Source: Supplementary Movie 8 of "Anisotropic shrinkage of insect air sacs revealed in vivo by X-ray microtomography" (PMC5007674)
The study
The authors use fast synchrotron X-ray phase contrast microtomography to record the three-dimensional structure of the air sac over time in one live, mature bell cricket (Meloimorpha japonica), held nearly still in a ventilated plastic container at normal oxygen and room temperature.

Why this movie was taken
It follows one transverse section, the 180th slice along the length of the air sac; companion movies show slices 110 and 290. There is no stain or label. Grey level reports refractive index: highest is white, lowest is black, so air is dark and tissue lighter. The large black region in the middle is the air sac; the other dark profiles are not labelled. Single panel. One tomogram was taken every 0.5 s (150 in all), covering 0 to 75 s; 1 s of movie is 5 s of real time, so frames repeat. No clock or scale bar; detector pixel size 6.5 µm.

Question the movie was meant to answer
At this level, does the outline of the air sac change over time, and if so, where along the outline and when?

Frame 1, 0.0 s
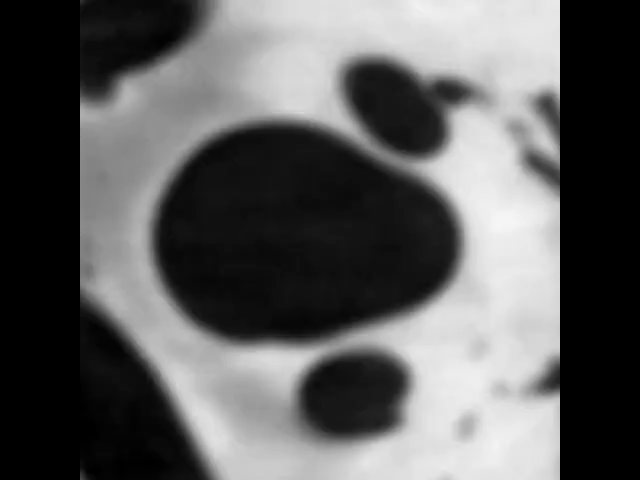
The air sac is a thin-walled, air-filled widening of the cricket's tracheal system, which carries oxygen to the tissues directly rather than through blood. In other insects, tracheae are held open by cuticular ridges called taenidia, while air sacs have few or weak ones and work as bellows. Body-wall muscles, usually abdominal, raise haemolymph pressure and squeeze the sac, and air leaves through open spiracles or shifts to other parts of the system. When the muscles relax, elastic recoil refills it. Because the sac is so compliant, its outline works as a gauge of the pressure difference across its wall. The experiment asks whether this section deforms in a living, restrained animal, and whether the whole wall yields or only part of it.

At the start the sac is well inflated: its lumen is broad and its wall mostly bulges smoothly outward, with no collapsed fold. It flattens to slightly concave only beside the two smaller air-dark profiles, probably tracheae or neighbouring sacs, so its resting shape seems partly set by what it is packed against. The surrounding tissue varies in density, perhaps fat body against muscle or haemolymph, so support may differ around the wall. One frame cannot show where the sac is in a breathing cycle.

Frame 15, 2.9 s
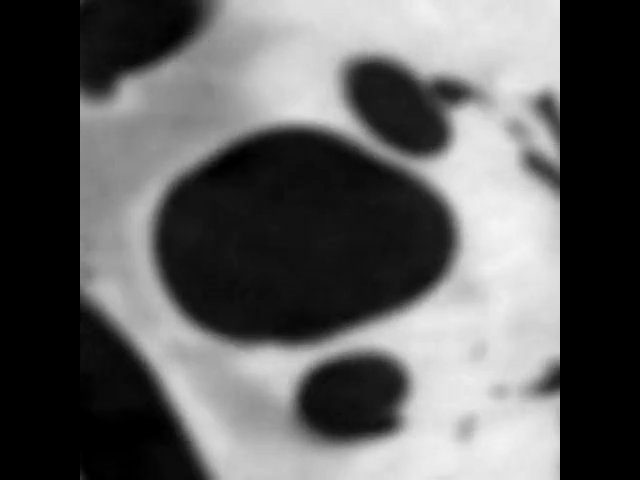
The air sac has begun to deflate at this level, and its wall is yielding locally rather than all round. It holds its shape for about the first 1.5 s, then starts to give near 1.9 s. By 2.9 s the wall facing the less dense tissue has moved in by about 4% of the sac's width and gone from a rounded bulge to an almost straight slope. The end between the two smaller air profiles draws in slightly, the wall beside one of them draws in by about 2%, and the broad end and the wall opposite the flattening barely move.

The other small air profile, beside the dent, responds first: it narrows by about 8% by 2.5 s and its sac-facing side retreats, while the sac wall there moves outward and the dent becomes shallower. So this neighbour is compressible too, or is pulled obliquely through the slice, and the event is not confined to the sac. The tissue around it hardly shifts, which argues against the whole body simply sliding. Rising haemolymph pressure, probably from body-wall muscle, could produce this, with each thin wall giving where it is least supported; a local push or pull from an organ or muscle would look similar. Lumen area has fallen by about 4.5%, so air has probably left this level. The sac widens at the same time at slice 110 in the companion movie, so some of that air may have moved along the sac.

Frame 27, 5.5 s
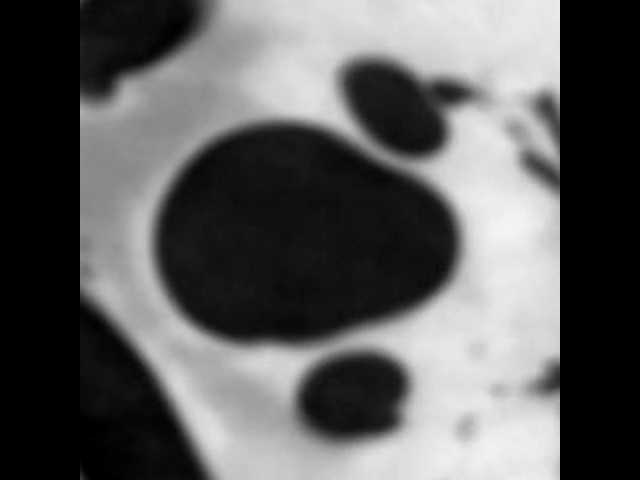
The air sac re-inflates, so the deflation was a brief, reversible squeeze, but its walls do not recover together. The wall facing the less dense tissue springs from an almost straight slope to a smooth bulge by 3.4 s, within one tomogram, which is faster than it had flattened. The narrowed air profile beside it regains its full width in the same step, and the dent there returns. At that moment, however, the broad end of the sac, which had stayed still, draws in by about 3% of the sac's width, so the lumen is still at its smallest, about 5% below its starting area. The broad end then moves back out, and area reaches about 98% of the resting value at 4.4 s and 99.5% at 5.5 s.

The squeeze therefore seems to move around the wall before it ends. Probably the force on the flattened side was released and elastic recoil rounded it before much air was back, so the broad end gave way until air entered; a second, separate push on the broad end would look the same. In the companion movie the sac at slice 110 is widest near 3.4 s and narrows as this level refills, which fits air returning along the sac, though entry through spiracles cannot be excluded.

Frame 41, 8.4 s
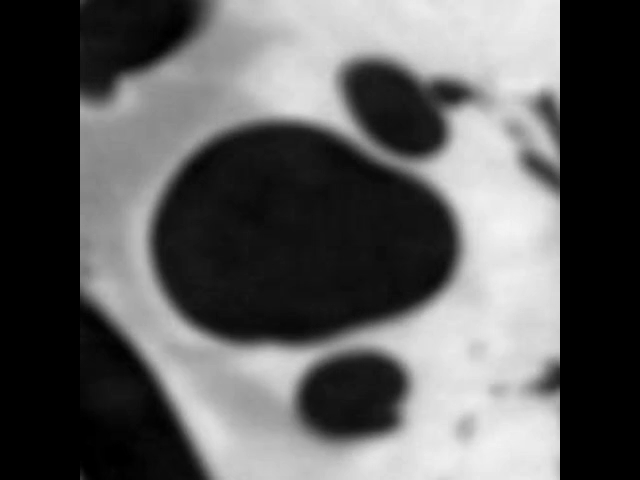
The air sac stays inflated, and no second squeeze follows in these 3 s. Instead it widens slowly and slightly: lumen area grows by about 1.5%, most of it by 6.9 s, and then levels off. The wall at the broad end, away from the two smaller air profiles, creeps outward by roughly 1% of the sac's width, while the end between the profiles and the dents beside them keep their shape.

This may be the end of refilling, but the companion movie offers another reading. At slice 110 the same sac shrinks by about 7% over these seconds, so air pushed out of that part may be gently inflating this one. Slow relaxation of the wall, or a tapering sac sliding a little along the body axis, could look the same at this size. The lack of another squeeze suggests that the earlier deflation was a discrete event, not part of continuous fast pumping, though one cycle cannot establish a rhythm.

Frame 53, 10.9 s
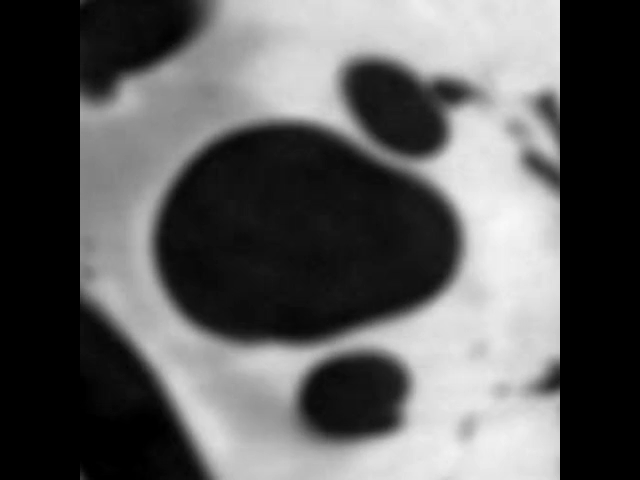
The air sac stays at rest with no second squeeze, and the slight widening seen up to 8.4 s now reverses. The broad end draws back by about 0.6% of the sac's width and lumen area falls by about 1%, while the neighbouring tissue shifts even less. In the companion movie the sac at slice 110 refills over the same seconds, by about 12% of its area. The two levels thus change in opposite directions, and probably share air: a gentle slow exchange along one sac, quite different in size and speed from the squeeze. Small movement along the body axis remains possible.

The period without a squeeze since refilling now exceeds 5 s, several times longer than the squeeze itself. That strengthens the view of a discrete event followed by rest. A nearly constant volume at this level also does not mean gas exchange has stopped, since oxygen can still diffuse through the tracheae.

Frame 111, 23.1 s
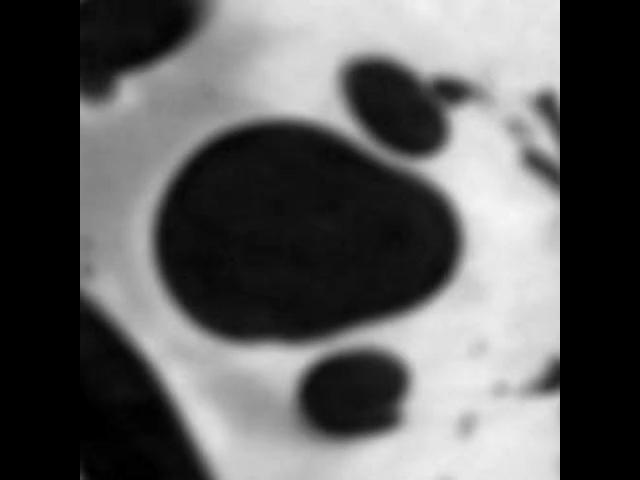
The air sac is squeezed once more and refills, so the earlier deflation was not a one-off. At 13.4 s the small air profile beside the dent has already narrowed by about 7%; by 14.1 s the wall facing the less dense tissue has flattened from a bulge to a nearly straight slope, the end between the two profiles has drawn in, and lumen area is down by 2 to 3%. By 14.9 s the sac is part-way back, and by 15.5 s its area is fully restored. This time the broad end does not draw in afterwards. The lumen then drifts down by about 1% until 22 s and back up by 23.1 s, when it matches 10.9 s.

The neighbour narrows and the same wall yields in the same order as before, so where and how the sac deforms seems to be set by its anatomy: probably uneven support, or a muscle or organ pressing at the same place. Full recovery implies elastic deformation with no lasting net loss of air at this level. The two squeezes are about 11 s apart, which favours intermittent ventilation, though one interval is not a rhythm. In the companion movie the sac at slice 110 is narrowing throughout this squeeze, whereas it widened during the first, so that level does not always receive the displaced air.

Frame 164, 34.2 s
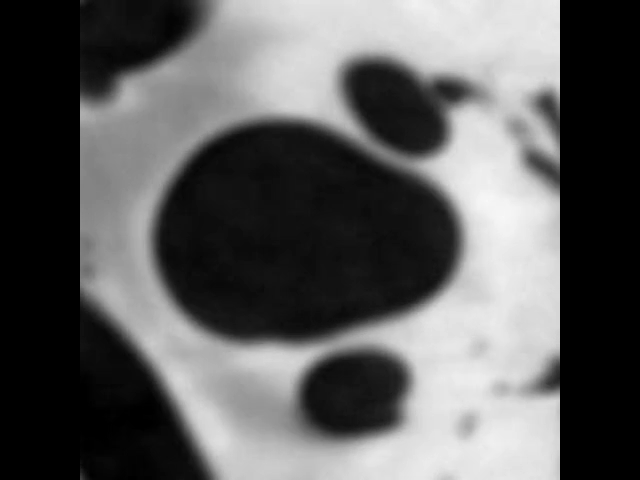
The air sac goes through a third squeeze and again recovers. The small air profile beside the dent narrows first, by about 6% at 24.2 s. By 24.6 s the wall facing the less dense tissue has given way just past flat into a very shallow inward dent with a shoulder, and by 25.2 s lumen area is down by about 3.5%. At 25.6 s that wall and the neighbour have sprung back, but the broad end now draws in by about 1.5% of the sac's width and takes a second or so to return, as it did after the squeeze at 3 s. The lumen stays about 1% small until 31 s, then widens to its earlier size by 34.2 s.

The inward dent means the wall is pushed past flat. A thin wall could buckle this way at its least supported point when haemolymph pressure exceeds air pressure, but a muscle or organ pressing there would look the same. The narrowing of the neighbour before the sac yields shows that more than the sac wall is involved.

The squeezes at 3, 14 and 25 s are each about 11 s apart, with none between, which points to slow, intermittent pumping with long rests in the inflated state.

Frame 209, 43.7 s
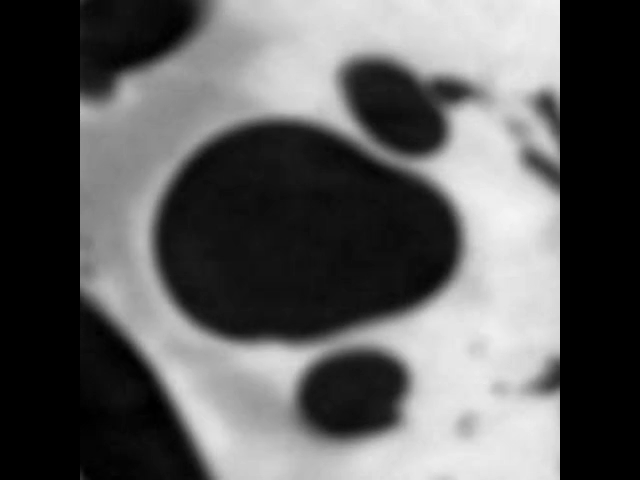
The air sac goes through a fourth squeeze and again recovers, this time slowly. The small air profile beside the dent narrows by about 7% between 35.3 and 35.7 s. The wall facing the less dense tissue then flattens to a nearly straight slope, the end between the two profiles and the wall beside the other one draw in, and lumen area falls by about 4% by 36.1 s. By 37.4 s the bulge is mostly back, but the lumen is still about 2% smaller than before and regains its size only by about 41 to 42 s.

The squeezes at 3, 14, 25 and 36 s are evenly spaced by about 11 s, which strengthens the case for regular pumping, probably driven by rhythmic muscle contraction. The wall stops at flat here, whereas it dented inward at 24.6 s, yet the lumen loses slightly more area, so this is not a weaker squeeze but a differently distributed one. As at 14 s, the broad end does not draw in and the neighbour widens back without overshoot; after the squeezes at 3 and 25 s the broad end drew in and the neighbour rebounded past its resting width. Two kinds of stroke may therefore alternate. The constant site still fits either a weakly supported wall or a local push.

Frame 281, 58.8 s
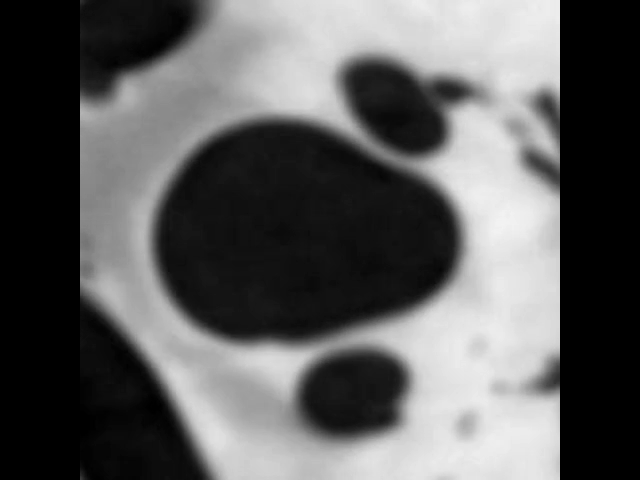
The air sac goes through a fifth squeeze, then rests inflated for nearly 10 s. The small air profile beside the dent narrows by about 7% from 46.2 s, and by 47.3 s the wall facing the less dense tissue has flattened to a nearly straight slope and lumen area is down by about 3%. By 47.9 s that wall is round again and the neighbour rebounds slightly past its resting width, while the broad end draws in by 1 to 2% of the sac's width and recovers by 49 s. As at 3 and 25 s, then, the broad end joins in late, which it did not do at 14 and 36 s. Lumen area then varies by only about 1% and ends slightly larger at 58.8 s.

Squeezes at 3, 14, 25, 36 and 47 s make a regular rhythm of about 11 s, with the sac inflated for most of each cycle. That fits brief, active compression followed by passive refilling, probably timed by a central pattern generator. In other crickets abdominal expiration is active, inspiration is passive and the rhythm comes from central networks, but the resting cycle of Gryllus is usually about 1 s, with some extended pauses (PMC6863954), so the much slower rhythm here may be an intermittent mode or a response to restraint. Complete recovery again points to elastic recoil, with no progressive loss of air at this level. The cause of the local yielding remains unresolved.

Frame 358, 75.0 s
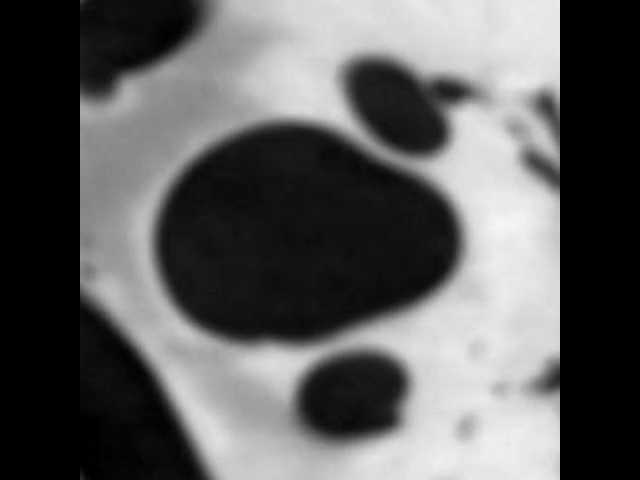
The air sac is squeezed twice in this interval, the second time just as the recording ends. In the sixth squeeze the small air profile beside the dent narrows by about 7% by 60.9 s, the wall facing the less dense tissue flattens by 61.3 s, and lumen area falls by about 4%. The bulge is mostly back by 62.0 s, but the wall stays slightly inside its resting line, and the lumen returns to full size only by about 67 to 68 s. The seventh begins near 73.5 s, flattens the same wall most at 74.6 s, and is already easing at 75.0 s, when the wall still looks flattened but is moving out again and the neighbour is widening. Its full recovery lies beyond the movie.

The order and site match the earlier squeezes, so the same muscle-driven pressure or local push probably acts each time. The interval has lengthened: squeezes came every 11 s up to 47 s, then after 14 and 13 s, which may mean a falling respiratory drive or simple variability. The slow refilling after 61 s runs while the companion slice 110 is first wide and then narrowing, so it may include air passing back along the sac.

Overall, this section deforms briefly and repeatedly, mainly along one side, then recovers elastically.

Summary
The air sac is a compliant, air-filled part of the tracheal system, and its outline reports the balance between air pressure inside and the tissue and haemolymph pressing outside. Here it rests inflated and is briefly squeezed seven times, at about 3, 14, 25, 36, 47, 61 and 74.6 s. The wall facing the less dense tissue flattens, or dents very slightly inward as at 24.6 s, and lumen area falls by about 2 to 5%. The wall rounds up again within one or two seconds, though the last traces can take several more.

The small air profile beside the sac's dent narrows by 6 to 8% about half a second before each squeeze peaks, so the sac is not the only compressible part. Recovery is nearly complete each time it is recorded (5.5, 23.1, 43.7 s), which implies elastic deformation. In other crickets abdominal muscles drive expiration and inspiration is passive (PMC6863954). That probably happens here, but muscle, spiracles and airflow are not visible, and a local push remains possible.

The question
Yes: the outline changes, briefly and unevenly. The wall facing the less dense tissue moves most, by about 3 to 4% of the sac's width. The end between the two smaller air profiles and the wall beside one of them draw in less, and the dent beside the other becomes shallower. The broad end stays still during the flattening but draws in just after the squeezes at 3, 25 and 47 s; the wall opposite the flattening barely moves. The frames at 2.9, 25.0, 35.7 and 47.7 s show the flattened shape, and 75.0 s shows a squeeze already easing. The frames at 5.5, 23.1 and 43.7 s show the inflated shape between squeezes.

The movie answers where and when clearly for this section of one animal. It does not show the cause or the volume of air moved. The companion slices show that other levels behave differently.

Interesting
1. The rhythm may slow. Intervals are about 11 s until 47 s, then 14 and 13 s. This could reflect lower respiratory drive, settling after handling, or an X-ray effect. The lengthening is fairly certain, but its meaning is not, with only two long intervals. Longer recordings at varied CO2 and X-ray dose would test it.

2. Two kinds of squeeze seem to alternate. At 3, 25 and 47 s the flattened wall snaps back within one tomogram, the neighbour rebounds past its resting width and the broad end then draws in; at slice 290 the sac also contracts by about 5 to 9%. At 14 and 36 s the wall recovers more slowly, the broad end stays out and slice 290 hardly changes. The squeeze at 61 s is mostly of the second kind, with a small contraction at slice 290. A pressure wave that travels the whole sac only every other time could explain this. The difference is fairly sure, the strict alternation less so with seven events. Faster tomography of the whole sac would test it.

3. The sac carries a second, slower rhythm. Between squeezes, lumen area here rises and falls by about 1 to 2%, opposite to the sac at slice 110, which swings by about 14% every 8 to 10 s. Air moving back and forth along the sac would do this, though a tapered sac sliding along the body axis could add to it. The squeezes fall at different phases of that cycle, so two drives may act on one sac. I am fairly sure of the opposition and moderately sure of the cause. Whole-sac volume, with muscle recordings, would separate the two.

